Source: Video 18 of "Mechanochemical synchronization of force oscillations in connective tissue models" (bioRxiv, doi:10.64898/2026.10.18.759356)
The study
The authors embed spheroids of primary human fibroblasts in 3D collagen gels, measure the forces they exert from the deformation of the surrounding matrix, and test how mechanical and chemical signals affect these forces.

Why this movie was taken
It is part of the description of how force generation is distributed around single spheroids of different sizes. One untreated spheroid made from 16000 breast cancer-associated fibroblasts is filmed in brightfield at its equatorial plane (dark disk). Collagen displacements between consecutive images are measured by particle image velocimetry; in this assay 4 µm beads in the gel serve as markers. Colour and arrows overlaid on the gel give the direction of displacement: red is inward (towards the spheroid), blue is outward; the colour bar runs from -1 to 1 µm/min. There is no fluorescent marker. Single panel. The printed clock (read as h:min) runs from 15:00 to 19:59, 300 frames, so 1 min per frame; its zero point is not stated for this movie. Scale bar 500 µm.

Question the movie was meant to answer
How do matrix displacements around the spheroid vary in space and time, and does their pattern stay the same during the recording?

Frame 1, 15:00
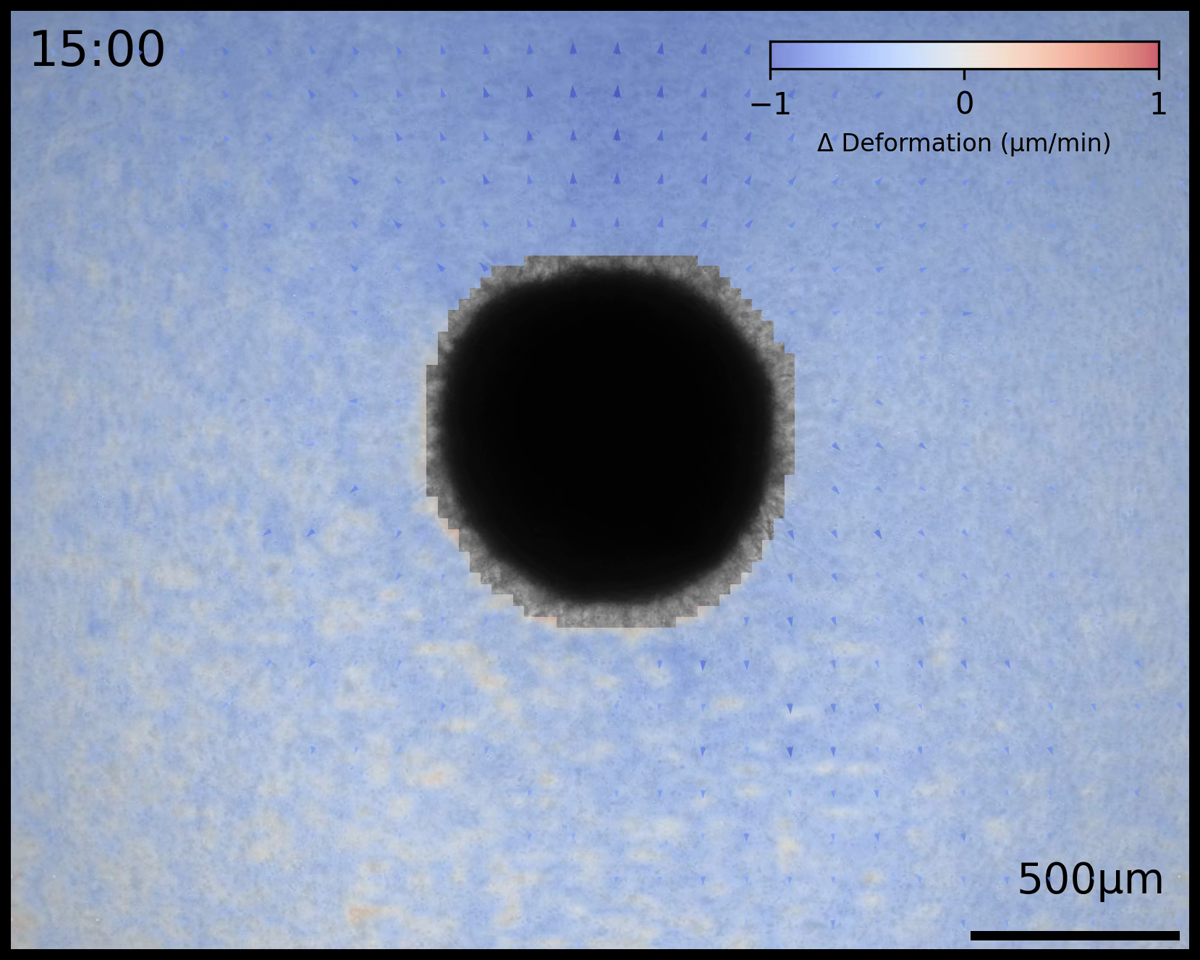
The spheroid, a compact ball of 16000 breast cancer-associated fibroblasts about 0.8 mm across, sits in a collagen network that it can grip and pull. Fibroblasts in collagen typically attach to fibres through integrins and shorten their actomyosin, drawing the matrix inward. The fibres carry this tension far beyond the cells, and the network recoils if the pull drops. The experiment asks whether the spheroid loads the gel evenly and steadily, or in patches and episodes. Each map shows only the last minute's change, so a still gel can remain under high tension.

At 15:00 the spheroid is dense and nearly round, opaque in brightfield, with a narrow textured rim left out of the map that may contain invading cells; none can be resolved. Nearly all the measured gel is moving outward at about 0.4 µm/min on average, fastest beyond one pole at about 0.5 µm/min. Beyond the opposite pole, movement is weaker and patchy, with spots near zero. Arrows diverge on opposite sides, so simple drift of the sample cannot explain everything. The gel is probably recoiling as net pull eases. The speed falls only gently, to about 0.3 µm/min some 0.9 mm away, but strain-stiffened collagen is known to pass deformation on with a very shallow decay (PMC7192581). One interval cannot exclude gel swelling or a focus change.

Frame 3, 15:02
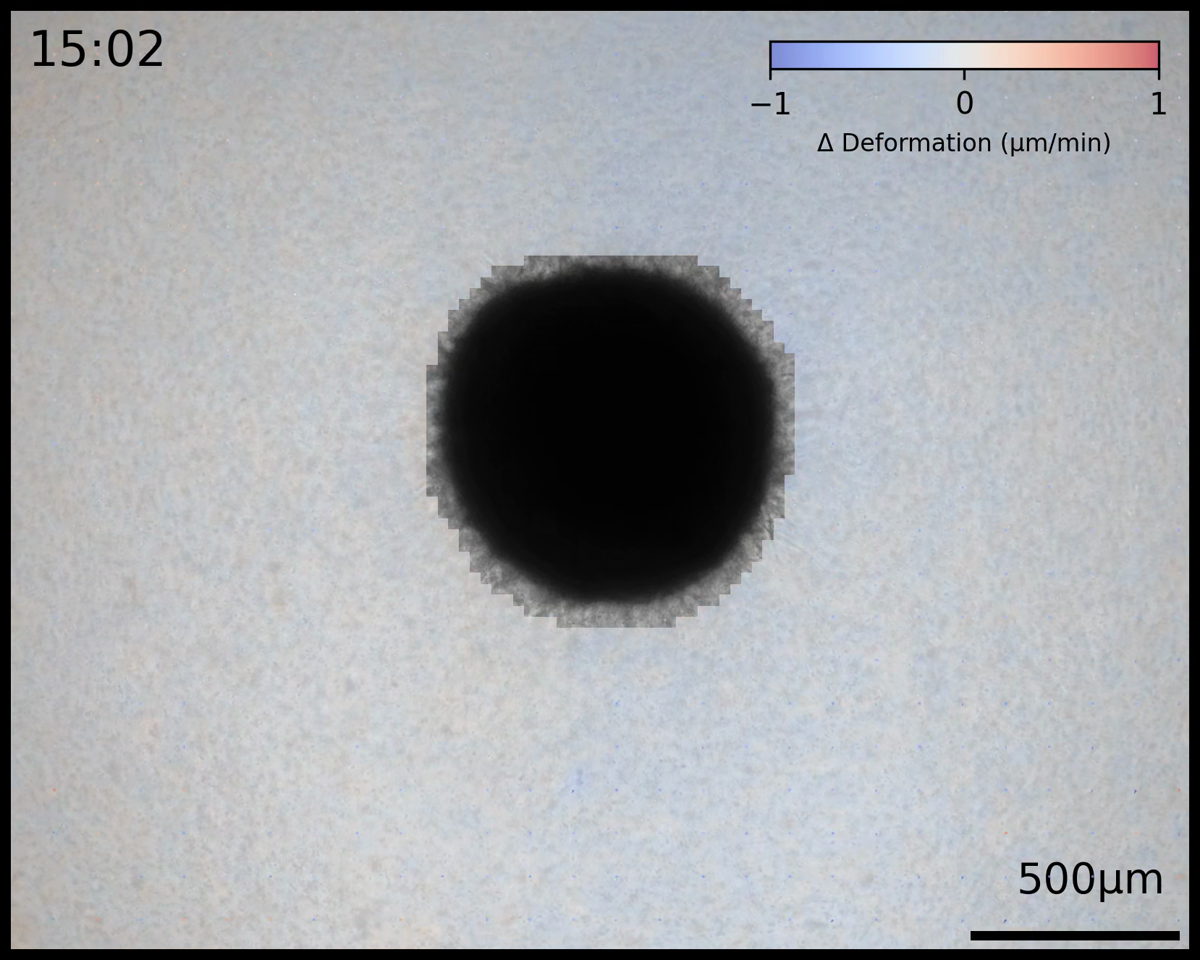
The gel has almost stopped moving, so the spheroid's pull and the matrix's resistance are now close to balance. Mean outward speed falls from about 0.35 µm/min at 15:00 to 0.16 at 15:01 and 0.04 at 15:02, staying greatest beyond the same pole. Faint outward motion remains beyond that pole and along one flank, while the opposite flank shows traces of inward movement close to the noise. The fibroblasts may well still be holding the network taut, because a steady load produces no new displacement.

Roughly halving or more each minute is how a loaded, viscoelastic collagen network would run down after the cells' tension has dropped, and connected fibres would slow together near and far. The cells need not all stop relaxing in step: the pull could have dropped earlier and the gel be completing its recoil. The drop itself lies before the first frame, so a passive settling of the gel after a disturbance cannot yet be excluded. The spheroid's outline stays the same.

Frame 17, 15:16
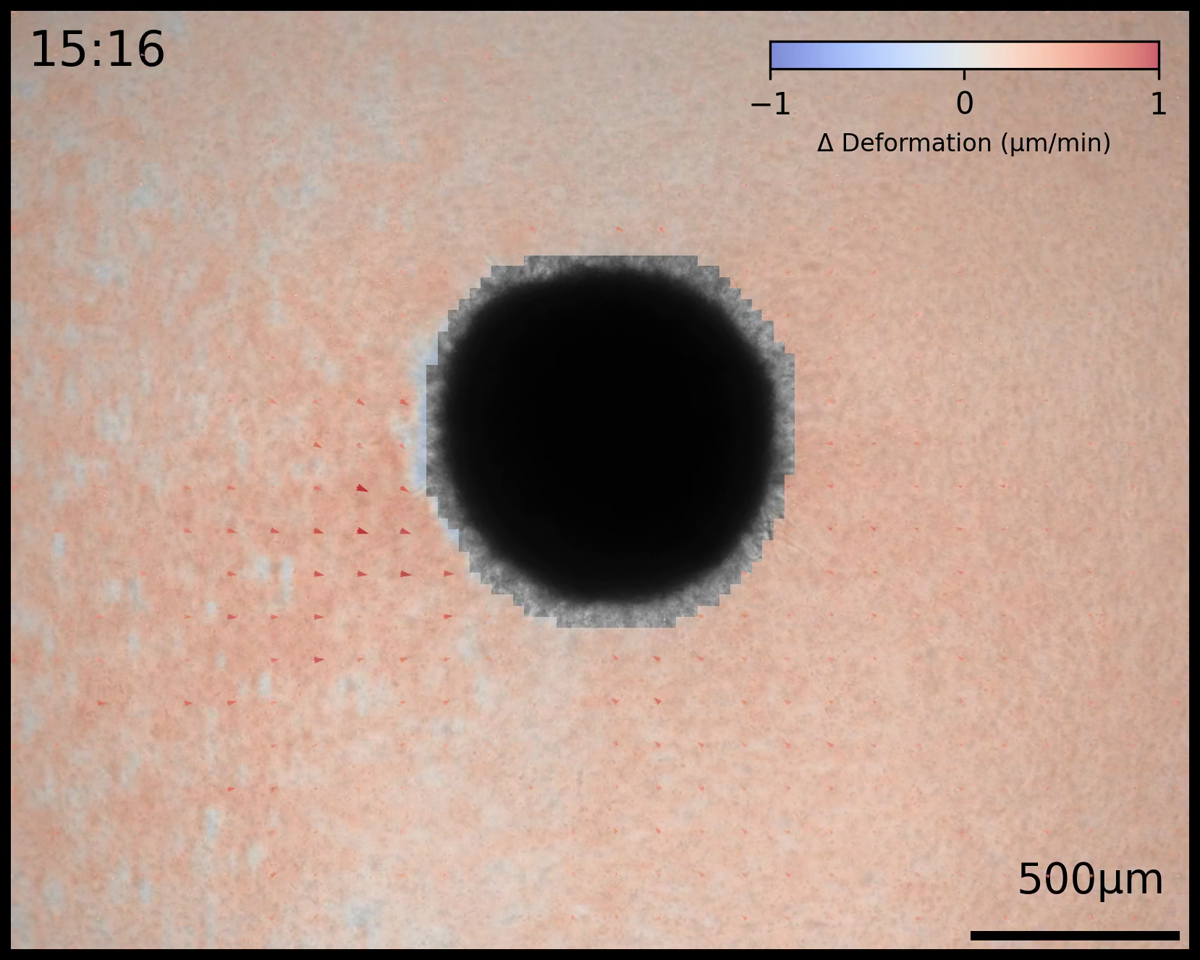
The fibroblasts are now tightening the network. From about 15:04 the gel moves inward on nearly all sides at close to 0.2 µm/min. Because opposite sides converge on the spheroid, drift alone cannot produce this pattern. Sustained actomyosin pulling, transmitted along the collagen, is the likely cause, and by 15:14 it has drawn the gel in by about 2.5 µm. The balance at 15:02 was therefore a turning point.

The pull is not evenly expressed. Inward motion begins more strongly on one flank, then by 15:07–15:09 peaks at about 0.4 µm/min beyond the pole that earlier moved outward fastest. The convergence wanes by 15:15 to less than 0.1 µm/min, as if the cells and the stretched network were nearing a standoff. At 15:16 it abruptly triples, strongest beyond the opposite flank, with the largest arrows close to the rim. A fresh burst of contraction by cells on that side would load the nearest fibres first, whereas a steady pull on slowly creeping collagen would not restart so suddenly; fibre slip remains possible.

The mottling and thin outward fringe at the rim may be tracking errors. The spheroid's outline hardly changes, so gel moves without visible compaction.

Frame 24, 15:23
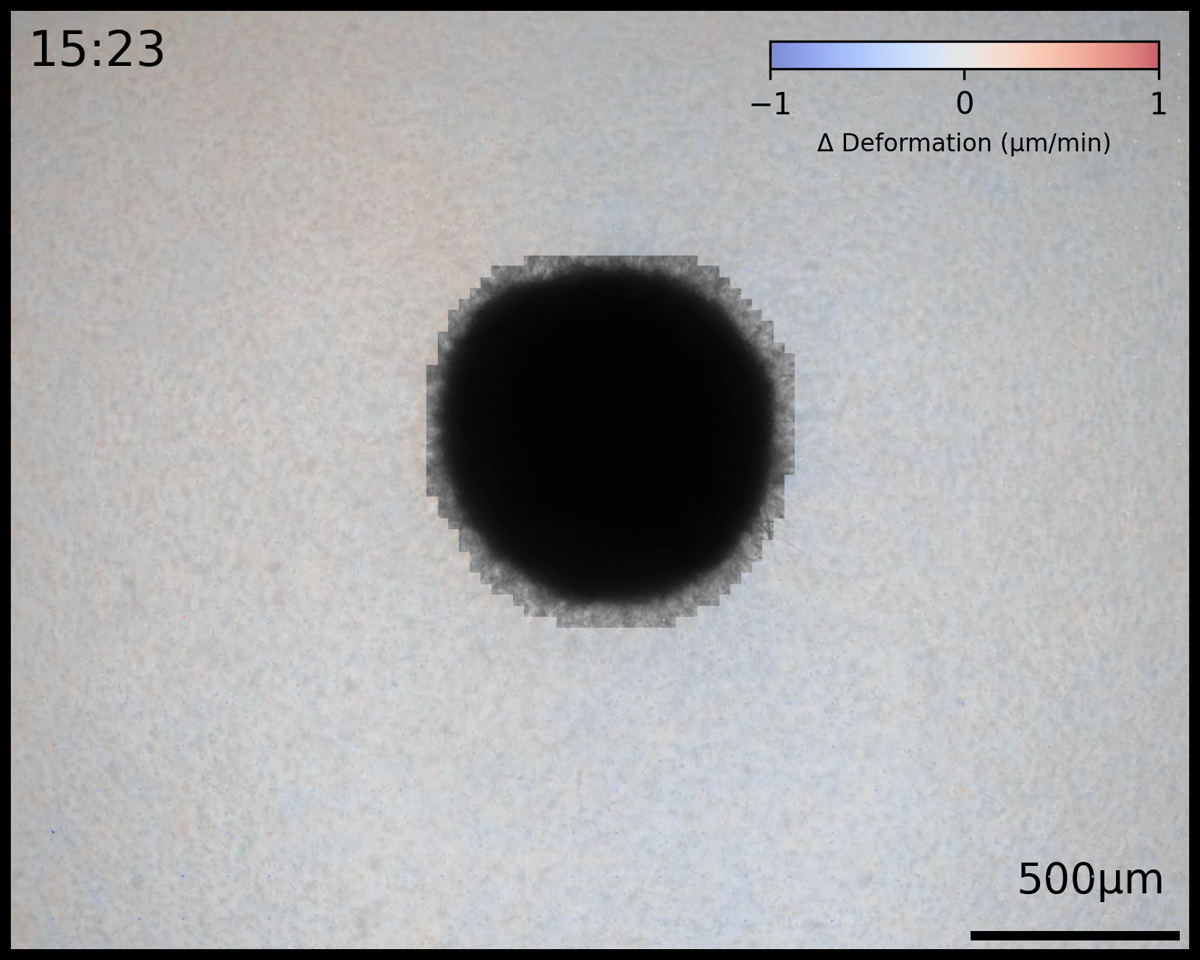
The fibroblasts' pull surges and then collapses, so the gel recoils and comes back to rest. At 15:17 the burst that began beyond one flank has spread to the pole that was quiet a minute earlier, moving gel inward at up to half a µm/min, while gel beyond the opposite pole has already stopped or begun to move out. By 15:18 outward motion covers the field, and at 15:19 it peaks at a mean of about 0.6 µm/min, above 0.8 beyond the pole that surged last. It then runs down smoothly, and by 15:23 almost nothing moves.

The reversal does not strike everywhere at once. It starts beyond the opposite pole and reaches the last-pulling pole and flank roughly 40 seconds later, by interpolation between frames. A contraction that passes around the spheroid, with each group of cells letting go soon after it pulls, would give this order; linked adhesions giving way could help. A temperature or focus change should act on all sides together and gives no reason for a sharp inward burst first. The stillness at 15:23 does not mean that tension is gone, because the gel has given back only about 1.8 µm of the nearly 3 µm drawn in since 15:04.

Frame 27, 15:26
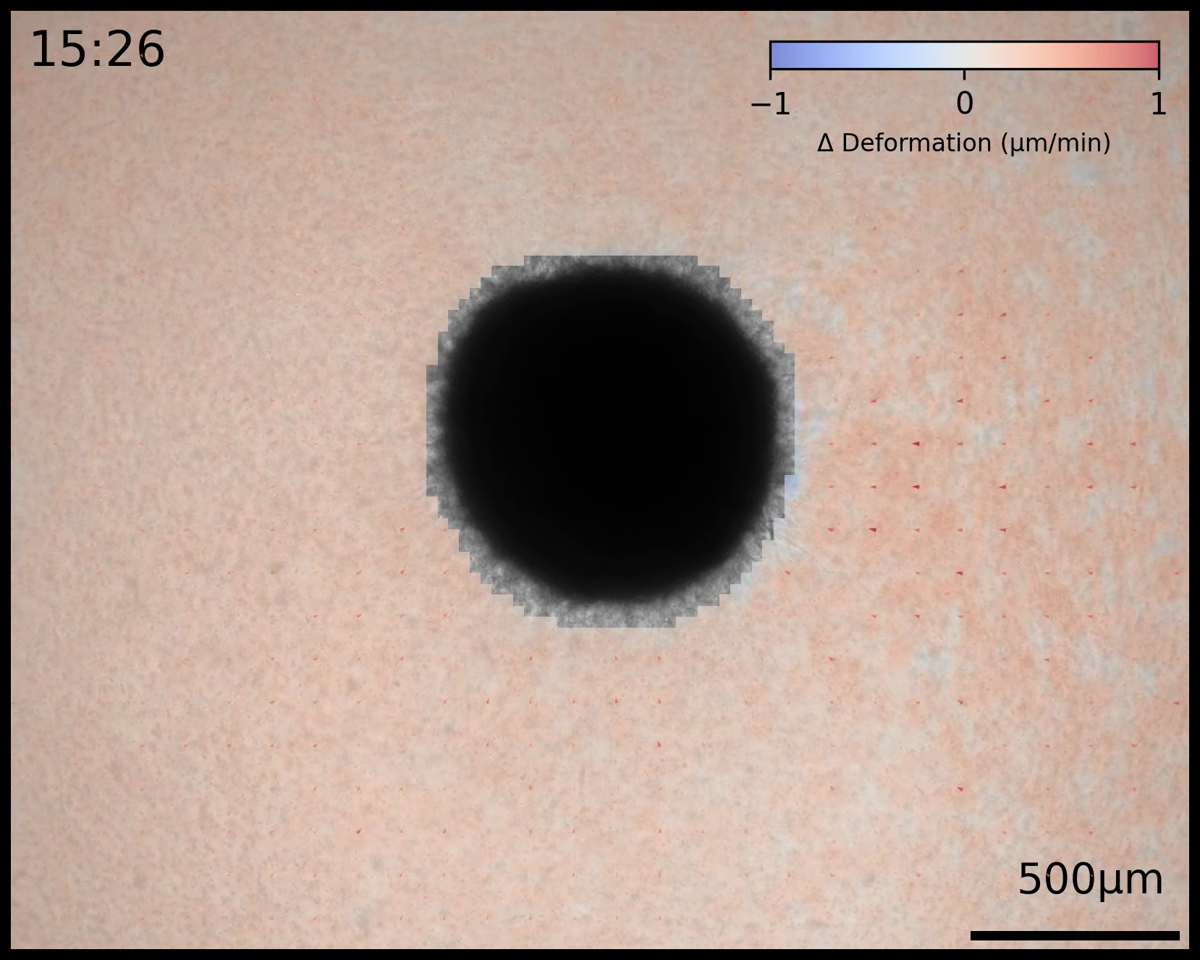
The gel is being drawn inward again, so the quiet at 15:23 was a turning point between phases. Faint inward motion appears at 15:24, mainly beyond one flank, and spreads to all sides by 15:26 at about 0.2 µm/min, still most mottled beyond that flank. Renewed actomyosin shortening across many fibroblasts, taking up the tension lost in the collapse, would produce this convergence.

Distant gel moves almost as fast as near gel: the speed varies little from 0.1 to 0.9 mm beyond the rim. In a soft elastic gel, motion should fall steeply with distance, but around contracting spheroids strain-stiffened collagen can carry deformation outward with a very shallow decay (PMC7192581). The flat profile is therefore compatible with cell pulling and, alone, does not identify its cause. Near-zero or slightly outward patches right at the rim are probably poor tracking at the spheroid's edge. The gradual onset, unlike the sudden burst at 15:16, suggests that load rebuilds by slow shortening of the cells. The spheroid itself shows no visible compaction.

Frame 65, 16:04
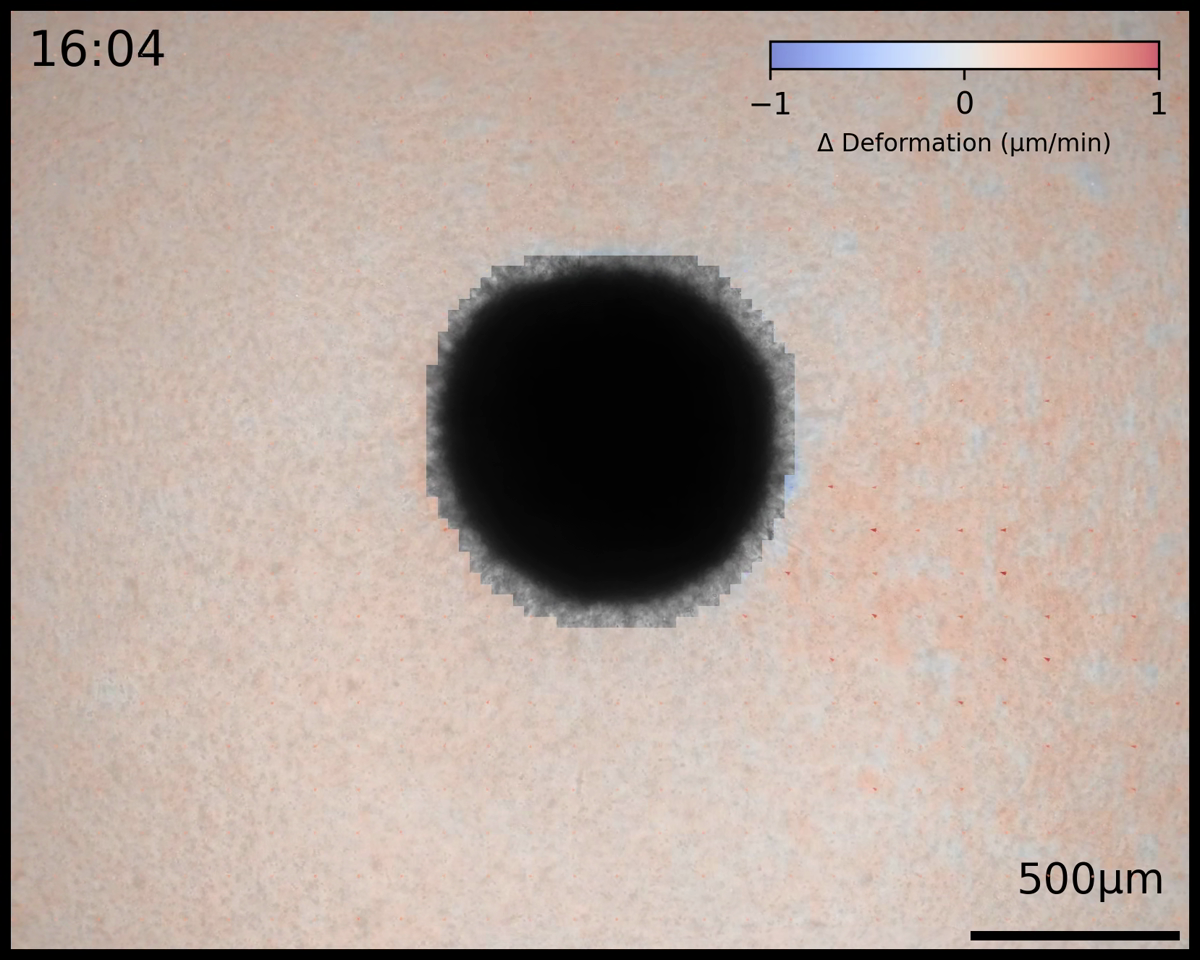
The fibroblasts load the collagen slowly and release it fast, in a near-regular beat. Gentle inward drawing lasts about 13 minutes, tightens in a brief surge at 15:36, and gives way to recoil that peaks at 15:39 at about 0.5 µm/min. The same sequence returns with a surge at 15:55–15:56 and recoil peaking at 15:58, and inward motion is back by 16:04. With 15:19, the interval is 19–20 minutes.

Each surge travels. At 15:55 it starts beyond one flank and the adjoining side of the opposite pole; by 15:56 fast inward sectors lie on both sides of the spheroid while gel at the starting side already moves out; at 15:57 only the favoured pole and its other flank still pull. Contraction passing both ways around the spheroid, followed by release, explains this order. Cells waiting through a recovery period before they can fire again would set the beat, which is a guess.

A shared temperature or focus cycle should not sweep around the sample. In another recording of the study, spheroids of three sizes shown on one clock beat independently, at about 20, 12 and 11 minutes. The favoured pole recoils fastest, at 0.8 µm/min, and no compaction is visible.

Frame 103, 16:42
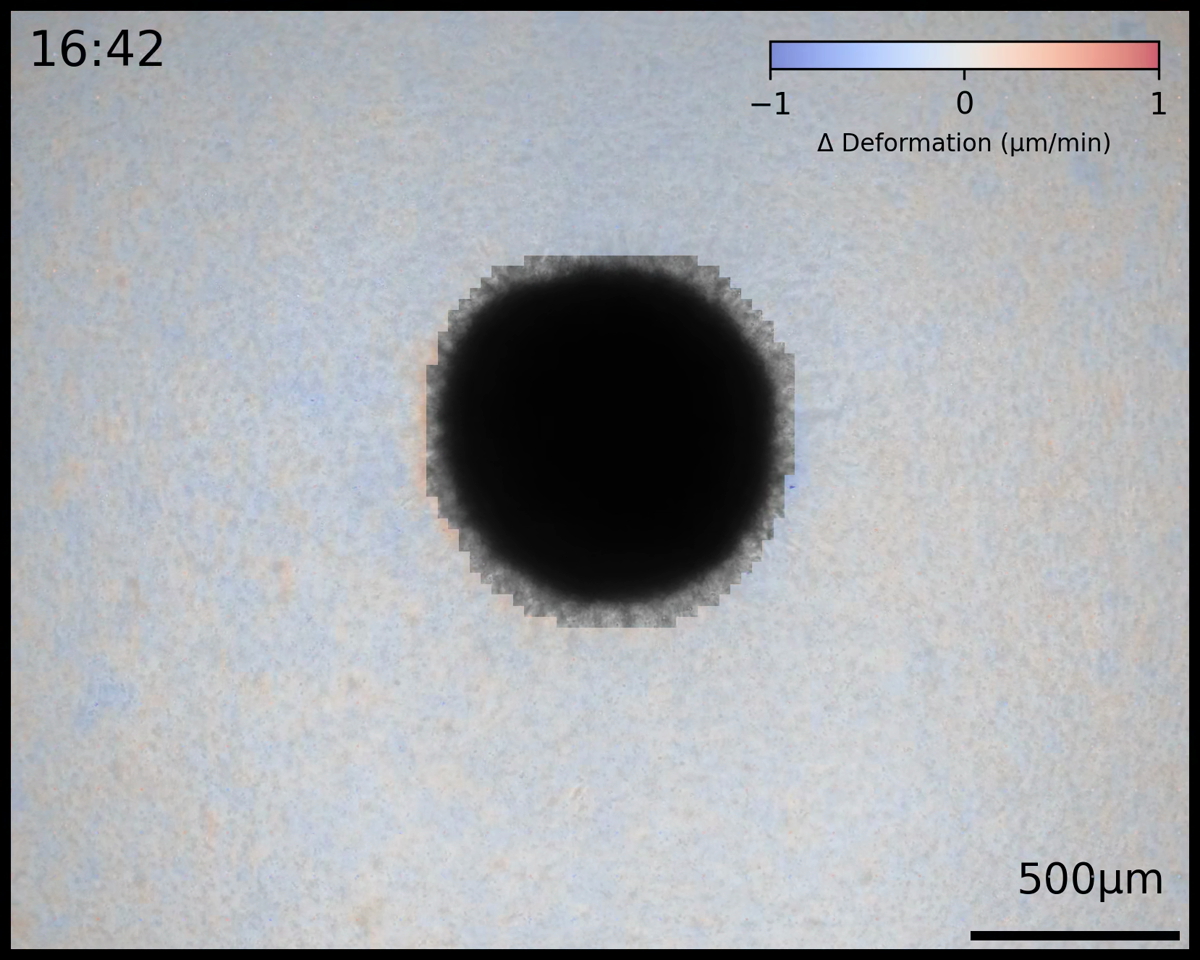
The fibroblasts fire two more contraction pulses, each a slow tightening, a travelling surge and a strong recoil. At 16:16 the surge begins beyond the opposite pole and adjoining flank. At 16:17 two opposite sectors converge while those between barely move, and at 16:18 the favoured pole pulls hard while the starting side already recoils. Two fronts running around the two sides of the spheroid and meeting at the far side fit this sequence, and sample drift does not. Outward motion covers the field at 16:19 and peaks at 16:20, at nearly 0.6 µm/min on average and 0.9 beyond the favoured pole.

The next surge, at 16:35–16:36, starts beyond the favoured pole and one flank and ends, at 16:37, between the opposite pole and the other flank. The starting point is therefore not fixed, although the favoured pole often pulls late. Recoil peaks at 16:38 and has nearly died by 16:42. At 16:36 gel close to the rim moves at about half a µm/min, as local traction predicts.

Inward motion outweighs the recoil by about 1 µm per cycle, so the spheroid ratchets the collagen inward without visible compaction of its own. A thin fringe at the rim moving against the gel is probably an edge-tracking error.

